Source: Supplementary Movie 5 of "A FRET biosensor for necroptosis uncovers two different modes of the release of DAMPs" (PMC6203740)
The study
The authors build a FRET biosensor, SMART, intended to follow necroptosis, a regulated form of necrosis that depends on the proteins RIPK3 and MLKL, in single living cells. SMART carries a modified fragment of mouse MLKL between ECFP (donor) and YPet (acceptor).

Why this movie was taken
It tests the sensor in another cell type, mouse embryonic fibroblasts (MEFs) stably expressing SMART. Cells were treated with TBZ (TNF, the SMAC mimetic BV6 and the caspase inhibitor zVAD), a combination used to induce necroptosis. Left: SMART imaging, the FRET/CFP ratio in pseudocolour; no colour key is printed in the frames. Right: DIC (transmitted light) merged with SYTOX in cyan, a dye that stains the nucleus once the cell membrane is permeable. Wide-field fluorescence microscope, 60x oil lens. The printed clock runs from 80 to 190 min; it is probably time after stimulation, but this is not stated for the movie. Scale bar 20 µm.

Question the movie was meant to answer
Does the SMART ratio change in MEFs after TBZ, and how does any change relate in time to cell shape and SYTOX staining?

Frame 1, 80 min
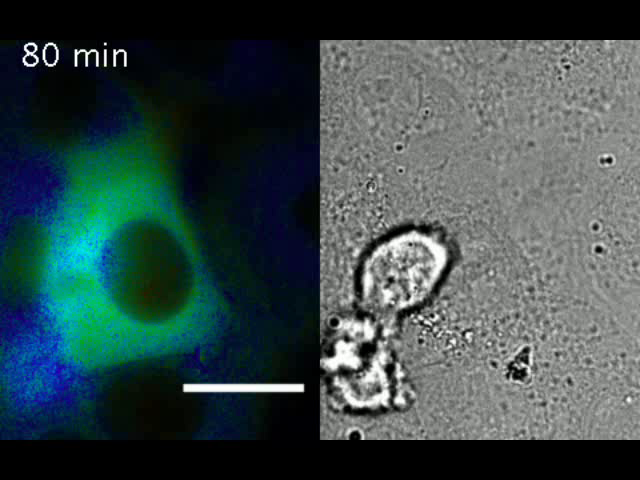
These fibroblasts are at a decision point between surviving TNF and dying from it. TNF receptor signalling normally favours survival. From other work, BV6 removes the cIAP ubiquitin ligases that restrain RIPK1, and zVAD blocks caspase-8, which would otherwise drive apoptosis and cut RIPK1 and RIPK3. RIPK3 can then assemble with RIPK1 and phosphorylate MLKL, which oligomerises and breaches the plasma membrane. SMART carries an MLKL fragment between two fluorophores, so a rearrangement linked to this pathway should alter energy transfer, while SYTOX reports the later loss of the membrane barrier.

At 80 min the main sensor-bearing cell still looks alive: it is broad and flat, its cytoplasm is filled with SMART, and its oval nucleus largely excludes the sensor. Its flat body gives little contrast in DIC, and no nucleus in the field takes up SYTOX, so no membrane permeabilisation is detectable yet.

A rounded, refractile cell overlies or abuts its flank, next to a blebbed clump. These may be stressed, dying or merely detached cells, and the overlap could contaminate the ratio there. The cytoplasmic ratio is fairly uniform apart from that flank; without a key, it serves only as a baseline for later change.

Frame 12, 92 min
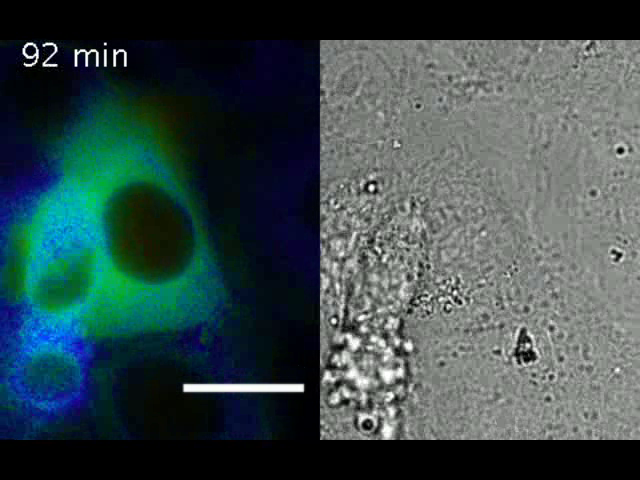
The main fibroblast has not visibly committed to death: it keeps its flat shape and sensor-free nucleus, its cytoplasmic SMART ratio shows no clear sustained shift, and no nucleus takes up SYTOX.

The active cells are the two beside it. The refractile one flattens, losing its bright rim within about 8 min and becoming a thin, granular body, so it is re-adhering and spreading. Its partner stays rounded and covered in blebs. Both carry SMART, and a small nucleus becomes distinct in each. Two joined, similar-sized cells that bleb and then respread suggest daughters finishing cytokinesis, although division itself was not seen. This weakens the earlier suggestion that they were dying or detached. Loss of refractility can also follow membrane rupture, but here SYTOX stays out and the sensor is retained.

The speckled, different ratio at the main cell's flank coincides with the overlapping neighbour, so it is probably mixed signal rather than local MLKL activity.

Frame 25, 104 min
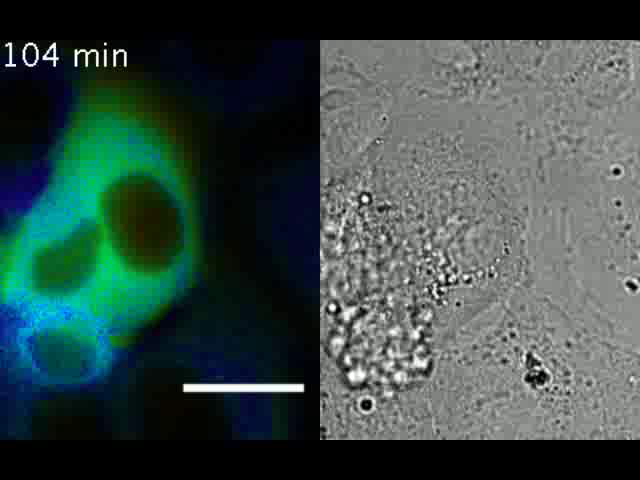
The main fibroblast is still intact, but it has begun to pull in its margin: the pointed corner on its free side retracts by roughly 5 µm, mostly between 96 and 98 min, and the cell becomes narrower and smoother. Actomyosin contraction with release of adhesions probably drives this. It could be ordinary motility or early rounding, and it is not specific to necroptosis. Its cytoplasmic SMART ratio shows no sustained shift, and SYTOX stays out of its nucleus.

The two neighbours remain restless. The upper one, which had flattened, blebs again around 96–100 min and then subsides partly, so the earlier account of steady respreading was too simple. Both their nuclei become larger and better defined while still largely excluding SMART. This fits nuclei re-expanding after mitosis, though stress-related swelling remains possible. The upper cell's ratio now blends with the main cell's, whereas the lower cell keeps a distinct, speckled rim, where thin or mixed signal makes the ratio unreliable. Neither takes up SYTOX, so blebbing here occurs without detectable membrane rupture.

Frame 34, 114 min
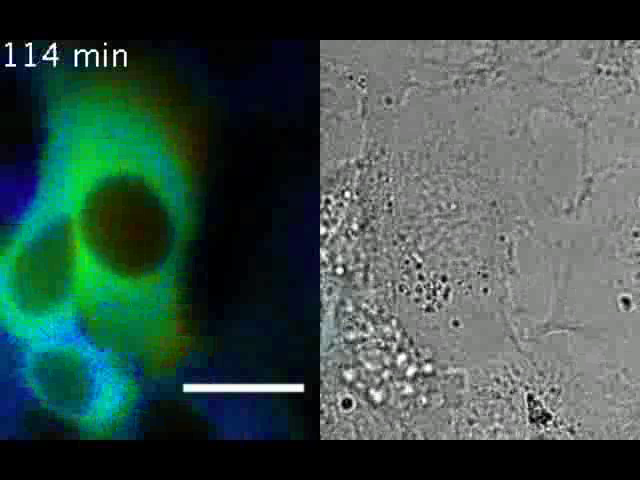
The main fibroblast is spreading again, so the earlier pull-in was probably motility rather than the start of rounding. It pushes a broad lobe several micrometres out beyond its nucleus, and the lobe stays flat and low-contrast in DIC, more like a lamella than a swollen bleb. Its nucleus becomes somewhat wider and rounder, perhaps from flattening or early swelling, but still excludes SMART and SYTOX.

A first, modest SMART shift may be starting. From about 108 to 114 min the ratio around the nucleus moves away from its earlier value, which could report MLKL-linked sensor rearrangement while the membrane is intact. The lower neighbour's ratio shifts the same way, so a shared focus or background effect remains possible; the extreme ratios at the new thin edge are unreliable.

That neighbour also extends a lobe, supporting respreading. Faint SYTOX appears beside the pair around 110–112 min but does not fill either visible nucleus, so it probably marks another permeabilised cell, perhaps out of focus or mostly outside the field.

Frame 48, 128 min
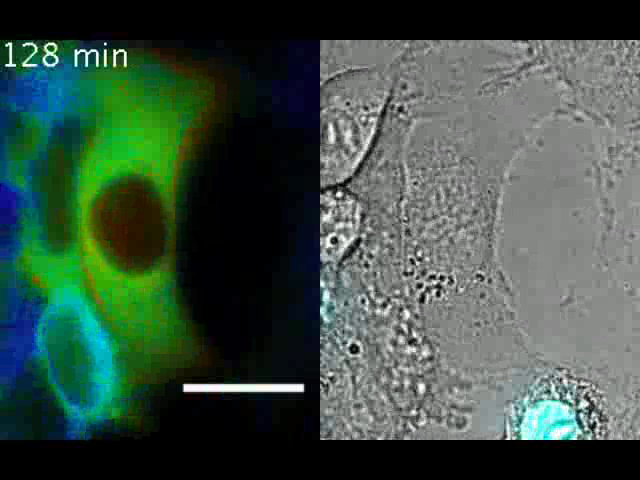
The main fibroblast now shows a clearer SMART shift while its membrane barrier holds. Its cytoplasmic ratio continues in the direction seen by 114 min, most strongly between 122 and 126 min, yet its nucleus excludes SYTOX. The lower neighbour's ratio moves the same way but less, so a shared optical drift may contribute, yet MLKL-linked sensor rearrangement in the main cell is more likely. Extreme ratios at the thin rims remain unreliable.

The earlier respreading has reversed: the free margin retracts into a concave arc between anchored ends, as contractile tension would produce, and the nucleus narrows by nearly 2 µm.

A granular cell below shows what permeabilisation looks like. It rounds up and its SMART signal becomes conspicuous by 122 min, with a modest ratio change that thickening could affect. At 124 min SYTOX is already in its nucleus and its sensor signal is gone, so dye entry and cytosol loss fall within the same 2 min. The dye then brightens as it binds more DNA. Necroptosis is likely but unproven.

Two more cells round up at the field edge beside the upper neighbour. One is small and granular from about 122 min; the other, larger, has a smooth, steep border and bright bodies inside by 126 min. Both still exclude SYTOX, so rounding precedes rupture here too.

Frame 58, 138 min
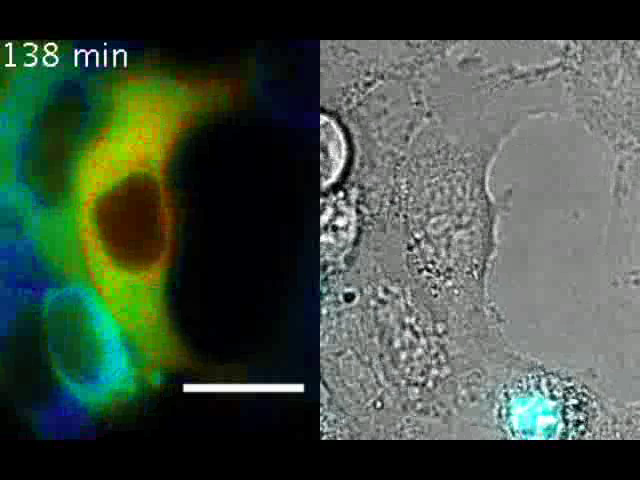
The main fibroblast now shows a SMART response throughout its cytoplasm while its plasma membrane still keeps SYTOX out. Its ratio moves further in the same direction, gradually at first and more strongly from 134 to 138 min. The lower neighbour's ratio shows no matching change, so a field-wide drift is unlikely. This fits MLKL-linked sensor rearrangement building over minutes, upstream of rupture, although the ratio alone cannot show that endogenous MLKL has reached the membrane.

The cell keeps contracting: its free margin retracts about 2 µm more and comes up against the nucleus, which narrows by about 1 µm and flattens on that side. Cortical tension or cell narrowing probably deforms it. The body looks more granular but has neither rounded up nor ballooned, so the sensor change precedes gross swelling here.

Beside the upper neighbour, the larger rounded cell draws in its pointed corner and becomes a smooth dome with a steep border, and the small granular cell beside it stays round. Both still exclude SYTOX, so these cells too pass through a rounded stage with an intact barrier. They carry too little sensor, and sit too far out of the field, for their ratio to be read. The SYTOX-stained nucleus of the permeabilised cell stays bright, as expected once DNA is exposed to the dye.

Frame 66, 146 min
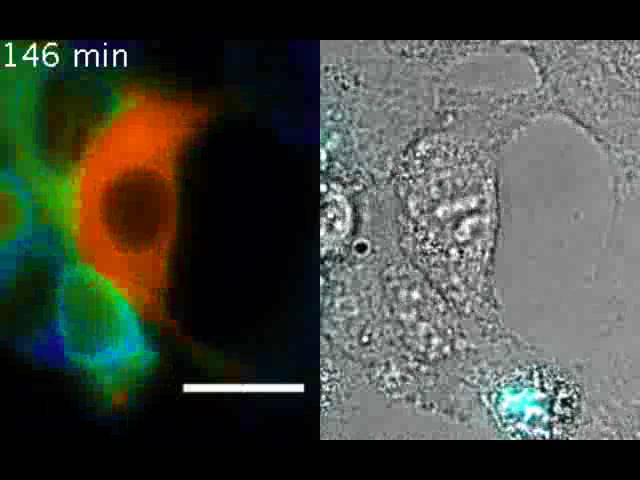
The main fibroblast enters its strongest SMART response yet while its membrane still excludes SYTOX. The ratio jumps between 138 and 142 min and by 144–146 min lies at what is probably the top of the displayed range throughout the cytoplasm. This fits sensor molecules rearranging throughout the cell, although a display ceiling could hide local differences or a further rise. The lower neighbour does not follow, so the response remains largely cell-specific.

Gross shape change now follows. The cell's pointed ends withdraw, leaving a thin trailing strand, and its concave free margin straightens, suggesting adhesion release and early rounding. Its nucleus shortens by nearly 3 µm, mostly between 140 and 144 min, and becomes rounder. The body turns coarse and granular in DIC, with bright structures over the nucleus that could be nucleoli, vacuoles or nuclear folds. Thickening may contribute, but no balloon has formed.

The larger rounded cell beside the upper neighbour loses its smooth, steep border by 140 min, and SYTOX appears in the granular remains at 140–142 min. It probably ruptured after rounding, with optical collapse and dye entry within a few minutes of each other. The smaller rounded cell beside it is still refractile and dye-free at 146 min.

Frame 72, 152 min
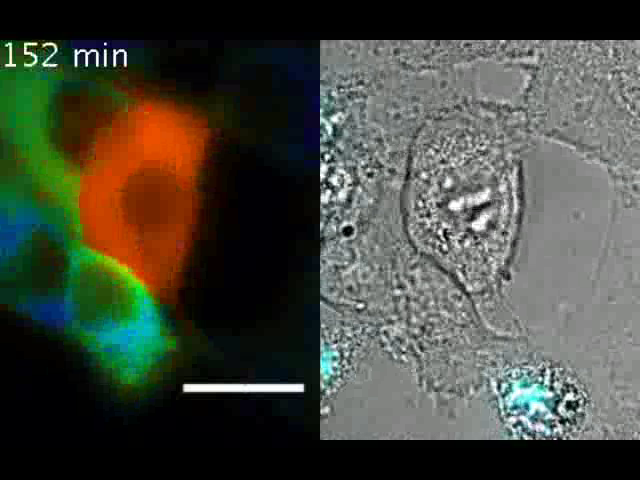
The main fibroblast is beginning to round up while its plasma membrane still keeps SYTOX out. Its free margin reverses from contraction and bulges about 4 µm into the gap, mostly by 150 min. Between 150 and 152 min a smooth, sharp outline appears around its granular interior. Its projected area hardly changes, so lost adhesion with cortical tension is enough to explain the bulge; water entry through early MLKL-linked membrane damage remains possible but is not shown. SMART stays at the top of its displayed range, so the strong response precedes visible rounding, but any further rise would be hidden. The nucleus becomes less distinct in the ratio image at 152 min; thicker cytoplasm above it may explain this, but sensor leaking into the nucleus is possible.

Rupture remains asynchronous. The smaller rounded cell at the field edge loses its refractile rim and its weak SMART signal between 146 and 148 min and is a flattened granular mass by 150 min, beside faint SYTOX, so it is probably lysing. Another permeabilised nucleus appears at the edge from 148 min. The lower neighbour still shifts only modestly and excludes SYTOX.

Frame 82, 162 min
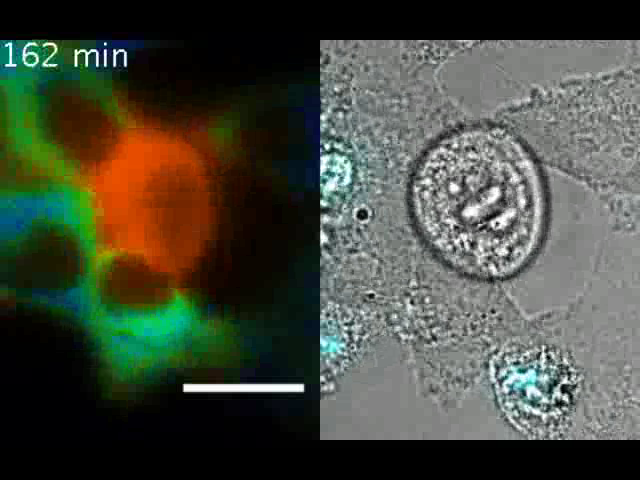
The main fibroblast rounds up, yet its plasma membrane still keeps SYTOX out and holds SMART in. Its trailing strand withdraws by about 160 min, and the elongated body becomes a smooth oval about 23 by 26 µm, fastest from 158 to 162 min. Lost adhesion with cortical tension, perhaps plus water entry, would produce this compact shape and its steep, dark DIC border. Its projected area changes little, so volume gain cannot be read directly.

SMART stays at the top of its displayed range, placing the sensor response before rounding and before any detectable rupture. The nucleus blurs further in the ratio image, as expected with thicker cytoplasm above it, though sensor entry remains possible.

The neighbour that collapsed at the field edge has a SYTOX-filled nucleus by about 156 min, supporting lysis. The lower sensor-bearing neighbour stays SYTOX-negative and spread, without a comparable SMART shift.

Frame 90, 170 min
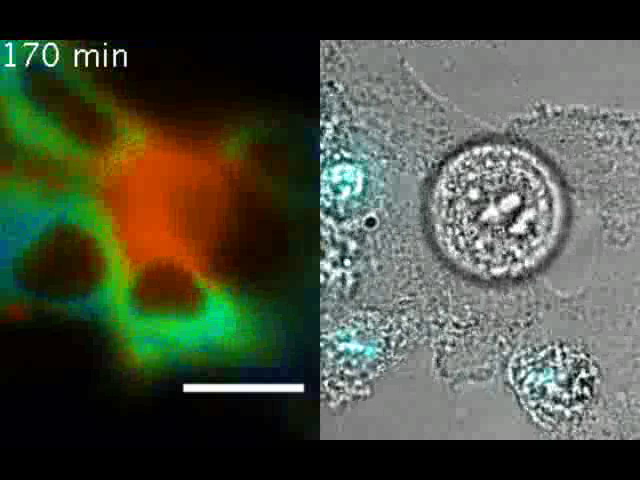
The main fibroblast finishes rounding, yet its plasma membrane still excludes SYTOX: the oval of 162 min becomes an almost perfect circle about 25 µm across, mostly by 166 min, then barely changes. With few adhesions left, cortical tension, perhaps with osmotic pressure, would pull the surface toward a sphere. Projected area stays nearly constant, so water uptake remains unproven.

SMART's ratio stays at the top of its displayed range, so more than 20 min have passed between the strong response and any detectable rupture; changes above that level would not show. Its signal blurs and dims slightly while neighbouring nuclei stay sharp, so the rounded cell has probably risen out of focus; slow sensor leakage is possible but unproven.

The lower neighbour's ratio shifts modestly in the same direction, mostly by 164 min, without rounding or SYTOX entry. This could be an early response, but signal from the defocused main cell may contaminate it. The upper neighbour's nucleus narrows and elongates, probably as that cell is stretched or squeezed. The cell-free gap also shrinks, suggesting that surrounding cells are still spreading.

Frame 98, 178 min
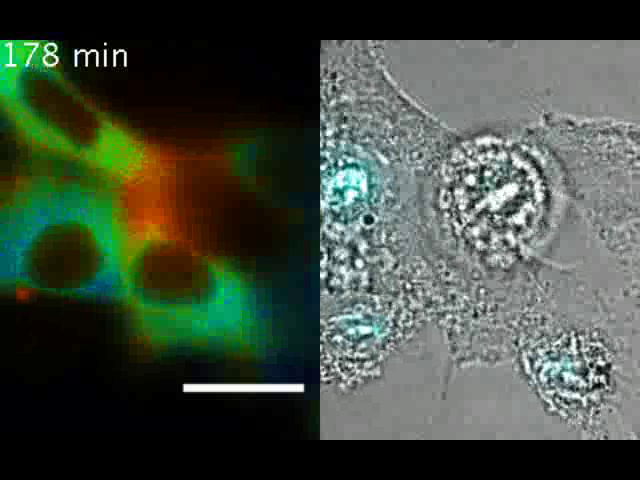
The main fibroblast now loses its membrane barrier. Its steep, dark DIC border weakens from about 174 min, mostly by 176 min, and is gone by 178 min, leaving a coarse granular body roughly 18 by 22 µm inside a faint, smooth envelope that is clearest on one side. This fits cytosol escaping through the plasma membrane, which lowers the cell's refractive index while organelles and cytoskeleton collapse around the nucleus. SMART dims only slightly until 176 min and then sharply by 178 min, when the first faint SYTOX appears over the nucleus. Protein loss and dye entry therefore begin within the same 2 min, after the border has started to fade. The remaining signal still reads as a high ratio, but a signal this faint is unreliable, and defocus may add to the dimming.

As this cell dims, the adjoining neighbours' cytoplasm moves back toward its earlier ratio and their nuclei lose their overlying haze. The modest neighbour shift I noted at 170 min was therefore probably mostly stray light. These neighbours stay spread, retain SMART and show sharp nuclei.

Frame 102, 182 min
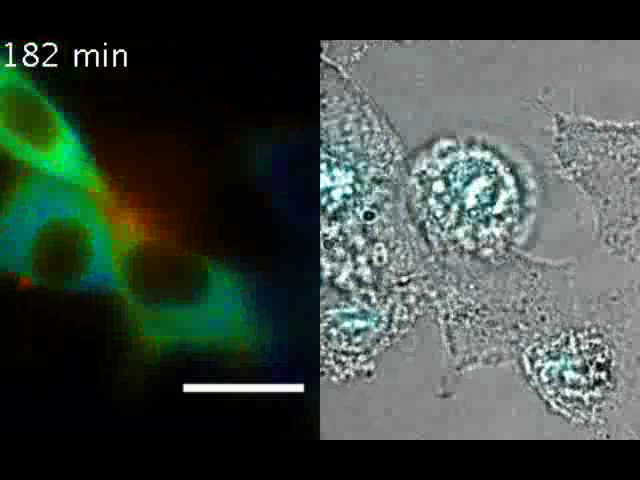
The main fibroblast's loss of its membrane barrier is now unmistakable: SYTOX over its nucleus, first faint at 178 min, roughly doubles by 180 min and is distinct by 182 min, while most of the remaining SMART signal disappears. The order in this cell is therefore SMART rise, rounding, fading of the refractile border, then sensor loss and dye entry together. First dye follows the strong response at 142–146 min by just over 30 min, as expected if MLKL-linked changes precede rupture.

The dead cell also loses its hold on its surroundings. Mostly between 180 and 182 min its body is displaced about 4 µm toward the upper neighbour, and the cell on its other side pulls back, opening a bare gap. A contact under tension probably gave way and both sides recoiled. The upper neighbour withdraws its blunt tip, and the nucleus of the cell beneath it narrows by about 2 µm, yet these sensor-bearing neighbours keep SMART and exclude SYTOX.

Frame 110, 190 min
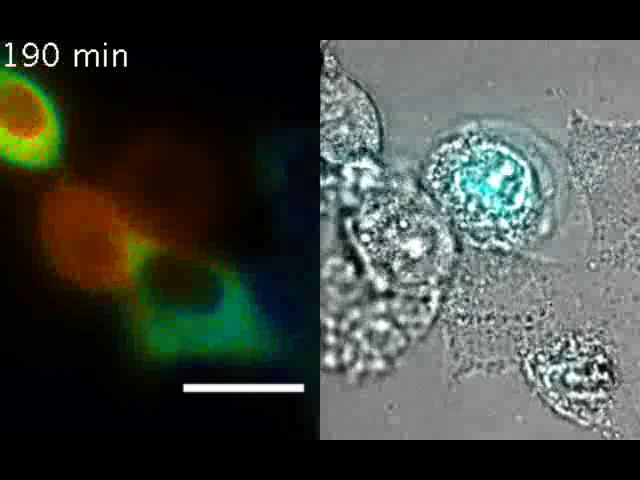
Two more sensor-bearing cells now respond, and they follow a different order from the main fibroblast. The cell beneath the upper neighbour pulls in its margin abruptly by 184 min, when its SMART ratio has only begun to rise. The ratio then climbs steeply to 188 min, while the cell becomes an oval about 14 by 18 µm. Rapid loss of adhesion and contraction therefore lead or accompany the response here. MLKL-linked sensor rearrangement is likely, though thickening could contribute. Its signal dims and its nuclear contrast nearly vanishes, perhaps from early sensor leakage and mixing or from defocus; SYTOX does not enter.

The upper neighbour also rounds, withdrawing its tip by about 8 µm. Its ratio rises later, mostly from 186 to 190 min, without SYTOX entry.

The dead fibroblast's nucleus stains more strongly as dye keeps binding exposed DNA. The third sensor-bearing cell, just below it, stays spread, with a low ratio and a dye-free nucleus. Timing thus differs greatly between adjacent cells, and rounding need not follow a long high-ratio phase, as it did in the main fibroblast.

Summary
TBZ engages TNF signalling while blocking cIAPs and caspases, which from other work lets RIPK1 and RIPK3 activate MLKL and breach the plasma membrane. The main fibroblast starts flat and SYTOX-negative at 80 min and remodels its margin until about 114 min, when its cytoplasmic SMART ratio begins to shift. The shift is clear by 128 min and steepest at 138–142 min; from about 146 min the ratio sits at what is probably the top of the display, so a true plateau cannot be told from a hidden rise. The cell contracts during the shift, rounds mainly at 158–166 min with little change in projected area, and remains dye-free as a near-circle at 170 min. Its refractile border weakens from about 174 min; SMART drops sharply and the first SYTOX appears together at 178 min, with clear staining by 182 min. Cytosol therefore probably escapes through a ruptured membrane after a long intact phase. Other cells die asynchronously: one lyses by 124 min, and two that had rounded at the field edge collapse at about 140 and 148 min. Two sensor-bearing neighbours round and shift at 182–190 min, while a third stays spread with a low ratio.

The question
The movie answers this partly. The ratio clearly changes after TBZ: compare 80, 114 and 146 min. In the main cell the strong shift precedes full rounding by about 20 min and SYTOX by just over 30 min (146, 170 and 178 min), although contraction overlaps the shift. In one neighbour, contraction accompanies or slightly leads the ratio change (184–188 min), so the order relative to shape is not fixed. Only one strongly responding cell is followed to SYTOX entry; the cell that lyses by 124 min showed only a modest shift. Rounding alone is unlikely to explain the rise: in the study's L929 movies, the ratio stays low with a RIPK3 inhibitor and in intact cells rounding during apoptosis or CCCP-induced necrosis. In other work, macrophages lacking RIPK3 or MLKL do not show the rise (PMC9722793). No such control is shown here for these MEFs, and the display hides the full size of the change. Thickness and stray light also affect some ratios.

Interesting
First, the main cell excludes SYTOX for over 30 min after its strong response. Membrane repair, such as the ESCRT-III shedding reported in other work (PMC9622947), or slow MLKL accumulation could explain this. One L929 cell in the study shows a similar delay of about 26 min; the cause is a guess. Depleting ESCRT-III should shorten it if repair matters; tagged MLKL would show accumulation.

Second, the refractile border fades by 176 min, before SMART loss and SYTOX entry, which begin together by 178 min. Water entry and small-solute exchange may come before pores pass protein and enough dye, or defocus may exaggerate the early fading. I am moderately sure of the order, which rests on one 2-min step. Faster confocal imaging with tracers of several sizes and SYTOX would test it.

Third, two neighbours round and respond within minutes of the main cell's rupture and recoil, while the third does not. Released contents or lost tension could promote death, but chance timing is equally plausible; confidence is low. Laser-lysing single cells, with and without contact, and measuring neighbours' SMART onset would test this.

